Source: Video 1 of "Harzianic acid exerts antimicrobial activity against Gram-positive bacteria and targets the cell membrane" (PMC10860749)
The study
The authors study how harzianic acid, a secondary metabolite of the fungus Oidiodendron flavum, acts on bacteria. They use dynamic bacterial morphology imaging, in which live cells are filmed during treatment and the membrane and nucleoid signals along single cells are plotted over time, to compare compounds.

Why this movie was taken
It is the vehicle control for the films of compound-treated cells. Bacillus subtilis strain 168 cells lie on an agarose pad and receive 1% DMSO without any antimicrobial; by the methods, the liquid (LB medium with DMSO) is added to the well in the pad after the second image. FM4-64 (red) stains the cell membrane and SYTO-9 (green) stains the nucleoid. Single panel, spinning disk confocal fluorescence, one frame every 3 min for 30 min (11 frames), with the clock printed at top left. Scale bar 5 µm.

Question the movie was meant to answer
What do cell length, the membrane signal and the nucleoid signal do over 30 min in cells given only the solvent?

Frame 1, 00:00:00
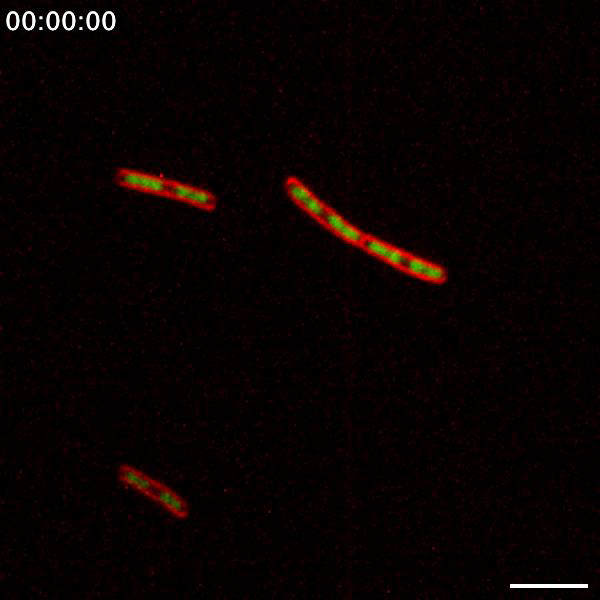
Bacillus subtilis is a rod-shaped, Gram-positive bacterium that grows by inserting new wall and membrane along its sides. As it lengthens, it replicates its chromosome, separates the copies and, in this species, builds a septum between them from an FtsZ ring. Daughters often stay joined as chains until autolysins cut the shared wall. FM4-64 inserts into the membrane and outlines each cell, while SYTO-9 binds nucleic acid and here marks mainly the compacted nucleoids. By the methods, LB with DMSO arrives only after the second image, so this frame is the untreated baseline. The film then tests whether solvent alone disturbs growth, the envelope or DNA organisation.

The cells look intact and in mid-cycle: smooth, continuous membrane encloses discrete nucleoids separated by DNA-poor gaps. The two shorter rods, roughly 5 and 6.5 µm long, each hold two nucleoids, so their chromosomes have already segregated. The longest, about 12 µm, carries four, and membrane signal crosses its middle at a slight narrowing, so it is probably two unseparated sister cells, each with two nucleoids. The lowest rod is dimmer in both dyes, perhaps through weaker staining or a slightly different focal height; one frame cannot show whether it is less active.

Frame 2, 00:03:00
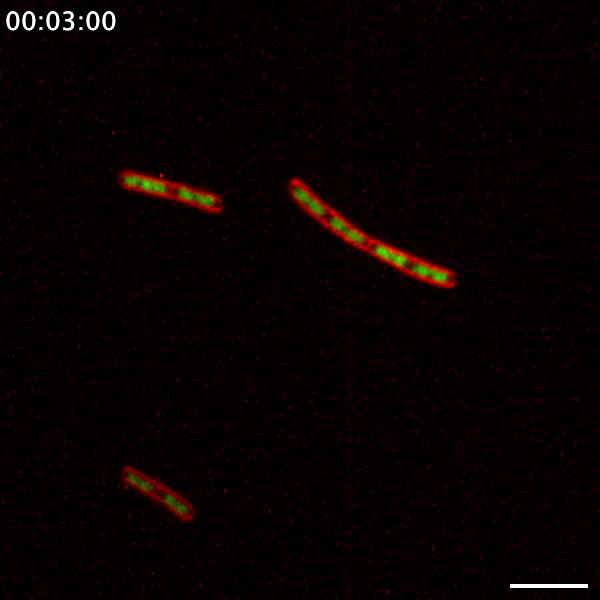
The cells keep growing before any solvent arrives: by the methods this is the second image, so LB with DMSO has yet to be added. All three rods are slightly longer, by about 3–6%; the long chain goes from roughly 12.1 to 12.5 µm. That is close to the measuring error for one cell, but all three agree, so they are probably inserting new wall and membrane. The dim lowest rod lengthens at least as much as the others, which argues against it being inactive.

FM4-64 still marks a continuous envelope but is already about 10–12% dimmer in every rod. With no solvent present, this drift must come from imaging or dye exchange with the pad, probably bleaching or redistribution, and any later fall has to be judged against it.

The chain's middle still carries membrane signal from side to side, supporting a septum between two joined sister cells. The nucleoid count is unchanged, but several nucleoids now look more clearly two-lobed. This could be replicating chromosomes beginning to separate, though a small focus shift could also produce it.

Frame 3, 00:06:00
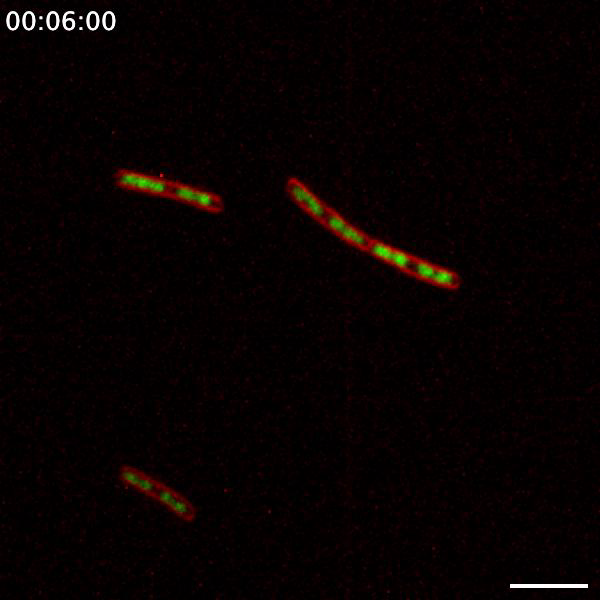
The cells keep elongating in this first image after LB with DMSO was due, so the solvent causes no immediate growth arrest. All three rods gain another 3–4%; the upper short rod now measures about 7 µm. If sustained, that would roughly double cell length in an hour, though single steps remain near measuring error.

FM4-64 drops by roughly 20% along every cell, yet the outlines stay continuous and the septum-like signal between the chained sisters persists. Membrane loss or rupture is therefore unlikely. The fall is larger than the one before addition, so two processes may be at work: the drift already under way, and dye drawn off by the new liquid. In the published version of this method the pad contains both dyes while the added LB is not described as containing any [PMC9249789], so dilution is plausible; the movie cannot separate it from bleaching, focus or a DMSO effect. SYTO-9 does not fall with it and even brightens in some nucleoids, so the two dyes are not dimming together.

Each cell keeps its nucleoid count, with no sign of DNA collapse or spreading. The paired lobes persist and are sharper in one sister of the chain and in the lowest rod, modestly strengthening the idea of replicating chromosomes moving apart, although sharper focus remains possible.

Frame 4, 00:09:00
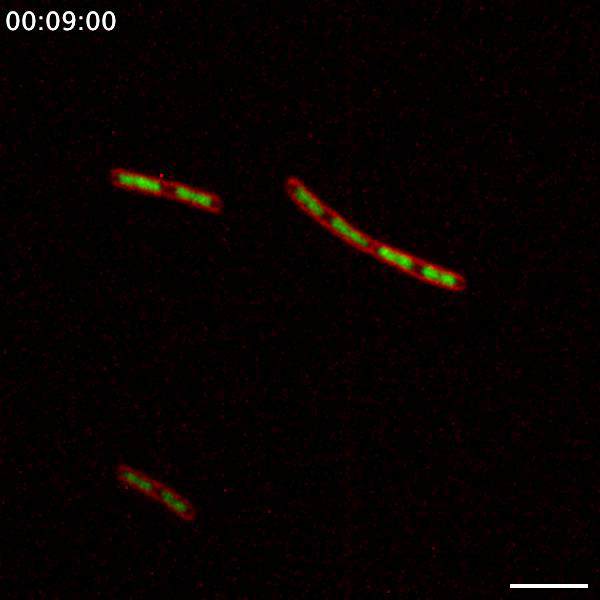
The solvent-treated cells keep growing at about their earlier pace, now two images after the medium was due. The upper short rod gains about 4% (to roughly 7.3 µm), the chain about 3% and the dim lowest rod slightly less. In the chain, one pole stays almost fixed, probably held by the pad. The septum and internal nucleoids shift along with the advancing pole, which fits wall insertion along the sides rather than at that tip alone.

The lowest rod may be starting to divide. FM4-64 in its DNA-poor midcell gap is now nearly twice that along the neighbouring axis, where it was about 1.2–1.5 times before. Membrane gathering at the middle of a cell between segregated chromosomes is what an early septum would look like, though the cell is dim and the signal must last.

The nucleoid count holds, but several paired lobes have blended into continuous rods, most clearly in the chain sister nearer the advancing pole; its outermost nucleoid stays two-lobed. This weakens my suggestion that the lobes were replicated chromosomes steadily separating. They may instead reflect shifting DNA folding or a small focus change.

FM4-64 is no dimmer than at 6 min and continuous, including at the chain's septum. The upper rod's DNA-poor midcell gap has widened slightly and carries faint membrane signal, possibly an early septum, though this is not yet clear.

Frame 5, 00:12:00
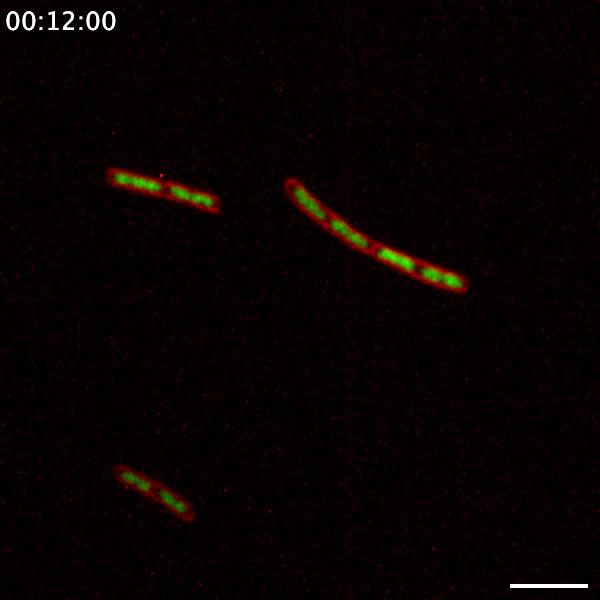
The cells keep growing in the solvent, and neither growth nor envelope shows progressive damage. The upper rod gains about 2–3%, the chain about 2% and the dim lowest rod perhaps more, too small a difference to call a slowdown. Over 12 min the upper rod has grown from about 6.5 to 7.5 µm, roughly on course to double in an hour. Since the start, both halves of the chain have lengthened on either side of the septum, so both joined sisters are probably elongating.

The lowest rod's midcell membrane signal persists between its two nucleoids, which favours an early septum there. In the chain sister farther from the outermost nucleoid, FM4-64 along the two sides of the midcell gap is slightly stronger than in neighbouring wall, too little to interpret yet.

In the upper rod, the DNA-poor midcell gap narrows again as one nucleoid extends toward it. The widening I noted at 9 min was therefore not sustained and does not support septation, though membrane signal at midcell keeps an early septum possible. Its nucleoids look lobed again, as expected if lobing reflects changing DNA folding or focus. FM4-64 is steady in the upper rod and only slightly dimmer in the other two, so the steep early fall has largely levelled off.

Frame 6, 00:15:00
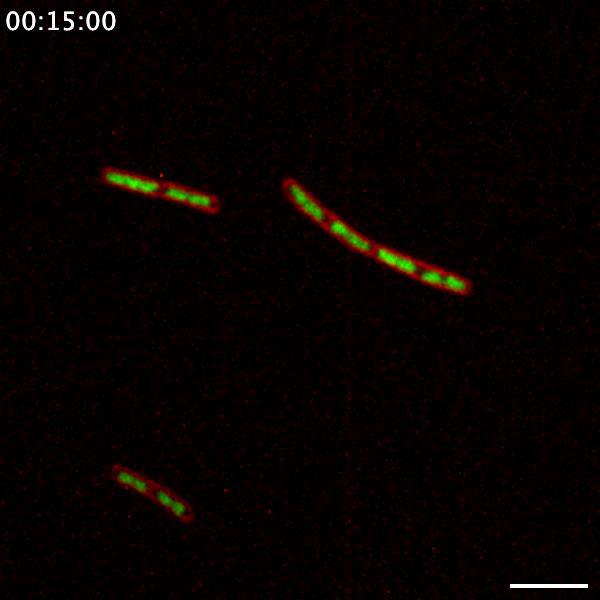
The cells keep elongating about 12 min after the solvent medium was due, and a division site is appearing in one chain sister. In the sister farther from the outermost nucleoid, FM4-64 has brightened as a pair of spots on the two sides of the midcell gap, and the membrane signal there is now about 1.5 times that of neighbouring wall. A ring of membrane starting to grow inward would first show at the sides like this. The lowest rod's midcell also stays bright between its nucleoids for a third image. The upper rod's midcell membrane signal remains too faint to call a septum.

The upper rod and the chain gain roughly 3–4% (to about 7.8 and 14 µm), and the dim lowest rod slightly less, within error. In the upper rod one pole advances while the other barely moves, and the midcell gap shifts about half as far as the advancing pole. Wall insertion spread along the sides would do this; growth at one tip would not.

The chain's outermost nucleoid now has a clear gap between its lobes. Because that nucleoid was still two-lobed at 9 min, it is the best candidate for replicated chromosomes separating, but the gap needs to last. Elsewhere lobing still fluctuates: the upper rod's longer nucleoid looks more continuous.

SYTO-9 brightens in the chain sister farther from that nucleoid, probably through dye uptake or focus, while FM4-64 still outlines every cell continuously.

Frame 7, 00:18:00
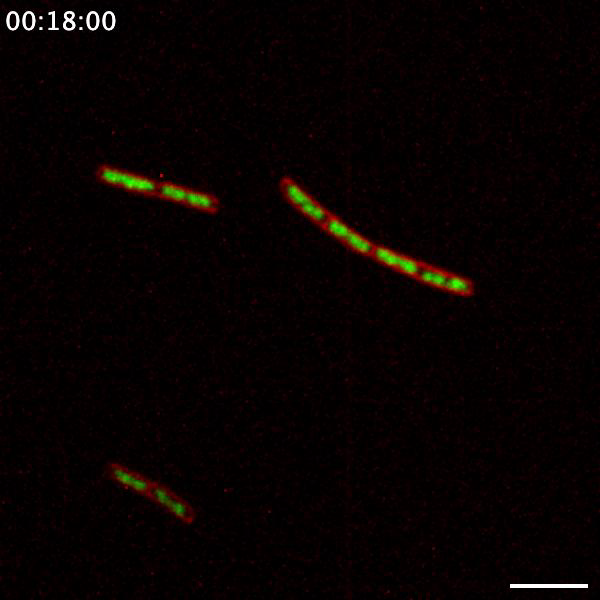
The cells keep elongating about 15 min after the solvent medium was due, so envelope growth continues without a visible lag while division sites strengthen. The upper rod and the chain each gain about 3% (to roughly 8.1 and 14.3 µm), and the dim lowest rod perhaps more. The upper rod is now about 24% longer than at the start, which still fits doubling in roughly an hour.

The lowest rod now shows a membrane band across its middle between the two nucleoids, with the cell slightly narrower there, so it is probably building a septum. In the chain sister farther from the outermost nucleoid, the FM4-64 spots on the two sides of midcell persist and are a little brighter, which fits the same process at an earlier stage. The other sister's midcell has begun to brighten slightly too. The upper rod's midcell still lacks a convincing septum. FM4-64 continues to trace unbroken outlines.

The chain's outermost nucleoid keeps its gap, though its inner lobe is dimmer, modestly strengthening the case for separating chromosome copies. The upper rod's shorter nucleoid and the chain's second nucleoid from the opposite end also show clearer paired lobes. In the lowest rod, the bridge between the lobes of one nucleoid thins while the lobes themselves hold their SYTO-9. Replicating chromosomes moving apart would produce this as the cells lengthen, but earlier lobes blended again, so these need to persist too.

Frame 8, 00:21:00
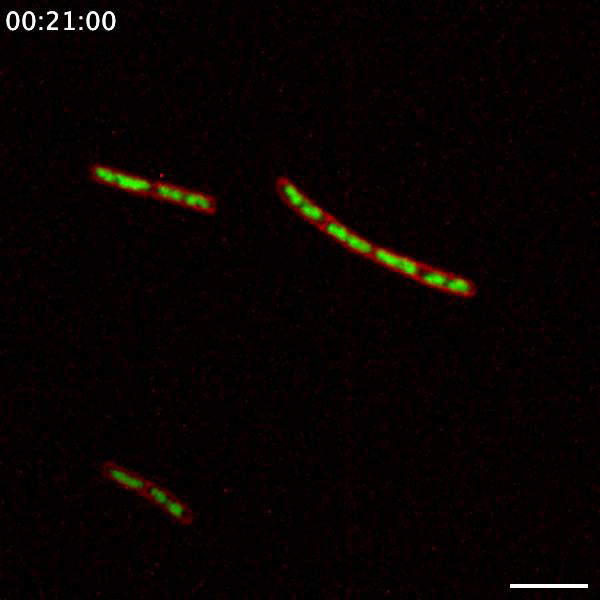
The cells keep growing about 18 min after the solvent medium was due, and their chromosomes increasingly look as if they are separating within each half-cell. All three rods lengthen by roughly 3–5%, with the upper one now near 8.4 µm, so elongation shows no sign of slowing.

The chain's outermost nucleoid keeps its gap for a third image and its dimmer inner lobe has recovered, which strengthens the case for replicated copies moving apart. The upper rod's shorter nucleoid also stays paired, while one nucleoid in the lowest rod and the one at the chain's opposite end now split more clearly. These newer gaps still need to last.

Division sites advance alongside. In the chain sister farther from the outermost nucleoid, FM4-64 on both sides of the midcell gap brightens again, for a third image, and signal is spreading between the sides, so an early septum is now likely. The other sister's midcell is brightening later and more weakly at its own DNA-poor gap. The lowest rod keeps its midcell band. These sites lie between already separated nucleoids, where a septum would not cut through DNA. The upper rod's midcell signal remains ambiguous.

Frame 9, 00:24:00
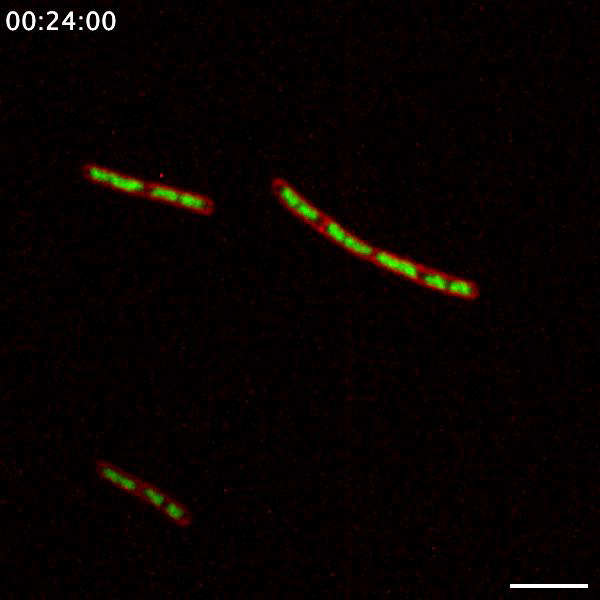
The cells keep elongating about 21 min after the solvent medium was due, and membrane now crosses the middle of one chain sister. In the sister farther from the outermost nucleoid, FM4-64 runs from side to side of the midcell gap at about three times the level along the neighbouring axis, where it first gathered mainly at the sides. A ring of new membrane growing inward between segregated chromosomes would look like this, so a septum is probable, though complete closure is not shown. The other sister's midcell keeps strengthening weakly, and the lowest rod's band persists. The upper rod's midcell remains ambiguous.

The upper rod and the chain lengthen by about 3%, the upper one to about 8.7 µm, and the lowest perhaps slightly more.

The lowest rod's split is now complete: almost no SYTO-9 bridges the two halves of that nucleoid, which had stretched and thinned since 15 min. This favours separating chromosome copies over focus flicker. FM4-64 does not rise in that new DNA-free gap, so lack of DNA alone does not explain the membrane bands at midcell. The outermost nucleoid holds its gap for a fourth image, and the upper rod's shorter nucleoid for a third. The split at the chain's opposite end is shallower, so separation there remains uncertain.

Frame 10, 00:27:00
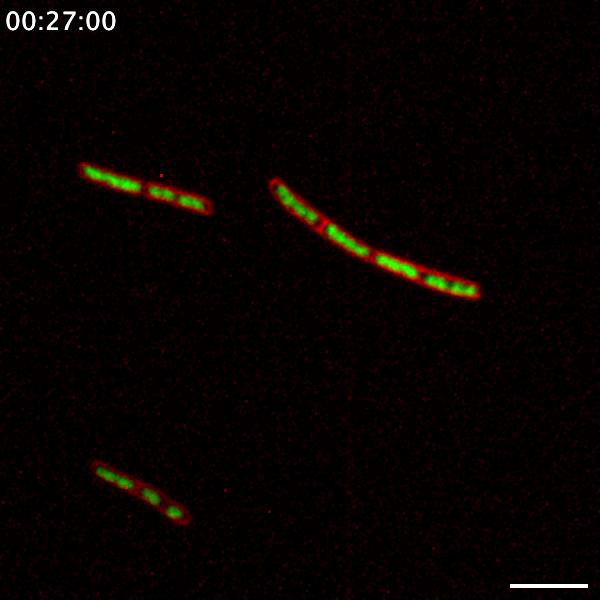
The sister farther from the outermost nucleoid strengthens its division septum. FM4-64 crosses its midcell as a bright band between the two nucleoids, continuing the build-up seen first at the sides and then across the middle. Membrane growing inward behind a constricting FtsZ ring would produce this sequence. In fast-growing B. subtilis elsewhere, constriction takes about 15 min [PMC8079713], a similar pace. Outlines are crisper in all cells, so focus may help, but the band also outshines the neighbouring side membrane. Complete closure and daughter separation are not shown. The other sister's midcell now carries a thinner cross-signal, probably a younger septum. The lowest rod's midcell band remains. The upper rod's midcell has a cleaner DNA-poor gap, and the cell is slightly narrower there, so division at that site is possible but unproven.

The upper and lowest rods lengthen by about 4% (the upper to roughly 9 µm) and the chain by 2–3%, so growth continues in the solvent.

The lowest rod's split widens to about 0.6 µm and the upper rod's shorter nucleoid splits more deeply, supporting separating chromosomes. The outermost nucleoid's gap is a little shallower and partly bridged. Both nucleoids beside the new band look more continuous than before, so separation within them is unsettled.

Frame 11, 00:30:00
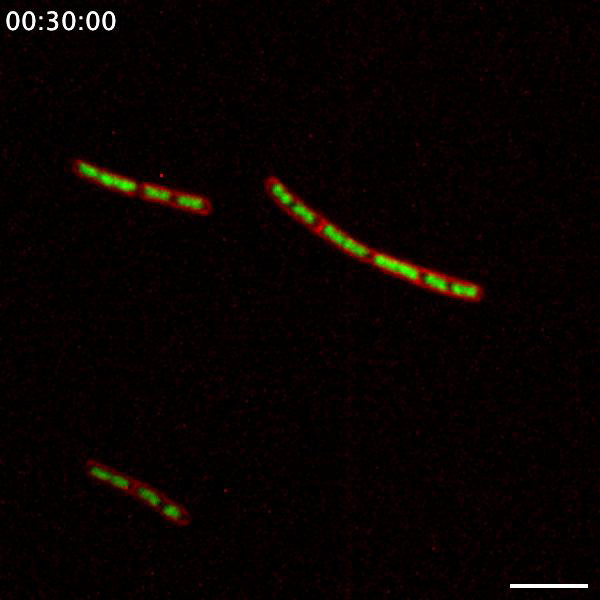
The chromosomes look more separated as the cells keep elongating, and the envelope stays intact to the end of the solvent control. DNA-poor gaps now divide four nucleoids: the upper rod's shorter one, one in the lowest rod, the outermost one of the chain and the one at its opposite end. The lowest rod's gap is narrower than at 27 min but still nearly free of SYTO-9. Gaps in four nucleoids of growing cells probably reflect replicated copies moving apart, although earlier reversals mean that focus and changing DNA folding still contribute.

The farther sister's FM4-64 band is more compact and brighter, nearly four times the neighbouring axis, strengthening the case for a septum. The other sister and the lowest rod keep weaker midcell bands. The upper rod has no bright band, but it is about 0.3 µm narrower at its midcell gap, with faint membrane across it; this fits a division site, perhaps an older septum starting to split. Closure and daughter separation remain unproven throughout.

All three rods lengthen by another 3%. The upper rod has grown from about 6.5 to 9.3 µm in 30 min, doubling in about an hour; the lowest is slightly faster and the pair slower, near 80 min. Growth, chromosome separation and division thus continue in solvent. FM4-64 fell mainly by 6 min, beginning before the medium, then drifted down slightly until about 21 min without breaking the outlines.

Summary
Bacillus subtilis lengthens by inserting wall and membrane along its sides, replicates and separates its chromosome, then builds a septum between the copies. In 30 min the upper rod grew by about 42% (6.5 to 9.3 µm), the lowest by about 47% and the joined pair by about 31%, without a visible pause after the medium was due at 3–6 min. FM4-64 fell 10–12% before the medium and about 20% at 6 min, then drifted down slightly to 21 min, but outlined every cell without a break. SYTO-9 rose by about half, mostly between 12 and 21 min. Nucleoids stayed discrete; many lobes came and went before 15 min, and by 30 min four nucleoids were split. Midcell membrane gathered in three of the four cells (counting both sisters): in the lowest rod from about 9 min, in the farther sister at the sides from 15 min and across from 24 min, and weakly in the other sister from 18–21 min. The upper rod only narrowed there. These are probably division septa. No cell separated or lysed.

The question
The movie answers clearly for length and partly for the dyes. Cells keep elongating throughout (compare 0, 15 and 30 min). The membrane signal drops early, partly before solvent, and remains continuous (0, 3 and 9 min), then builds midcell bands (15, 24 and 30 min). Nucleoid signal brightens and stays in compact bodies that lengthen and increasingly subdivide (9, 24 and 30 min), without collapse or spreading. By contrast, the nucleoid signal disappears in the paper's harzianic acid and nisin films. Steady growth matches earlier DMSO controls of this method [PMC9249789]. Intensities are affected by focus and dye exchange. With three objects, two pre-addition images and no solvent-free film, I cannot exclude a mild DMSO effect; elsewhere, sudden DMSO exposure slightly lengthened B. subtilis constriction [PMC8079713].

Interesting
First, in each of the four cells, one nucleoid splits clearly while its partner stays continuous or less divided; in both sisters it is the one at the free pole. Chromosome copies may segregate out of step, perhaps linked to pole age. The asymmetry is visible, but the cause is a guess. Labelled replication origins and DnaN, with pole age tracked, would test it.

Second, the two sisters are out of step in division: the one with the earlier, stronger band also lengthened more (about 35% versus 25%), and the pair grew less than the single rods. Sisters may differ in cell-cycle stage or growth rate. I am unsure, because the shared septum is hard to place. Many tracked pairs with FtsZ-GFP would settle it.

Third, the dyes change at different times: FM4-64 falls mainly by 6 min, SYTO-9 rises mainly later. Bleaching or dilution of FM4-64 with continuing SYTO-9 uptake from the pad is likely; a solvent effect on membrane or permeability is possible, but cannot explain the fall before addition. Adding plain LB, or LB containing both dyes, with and without DMSO, would separate these.

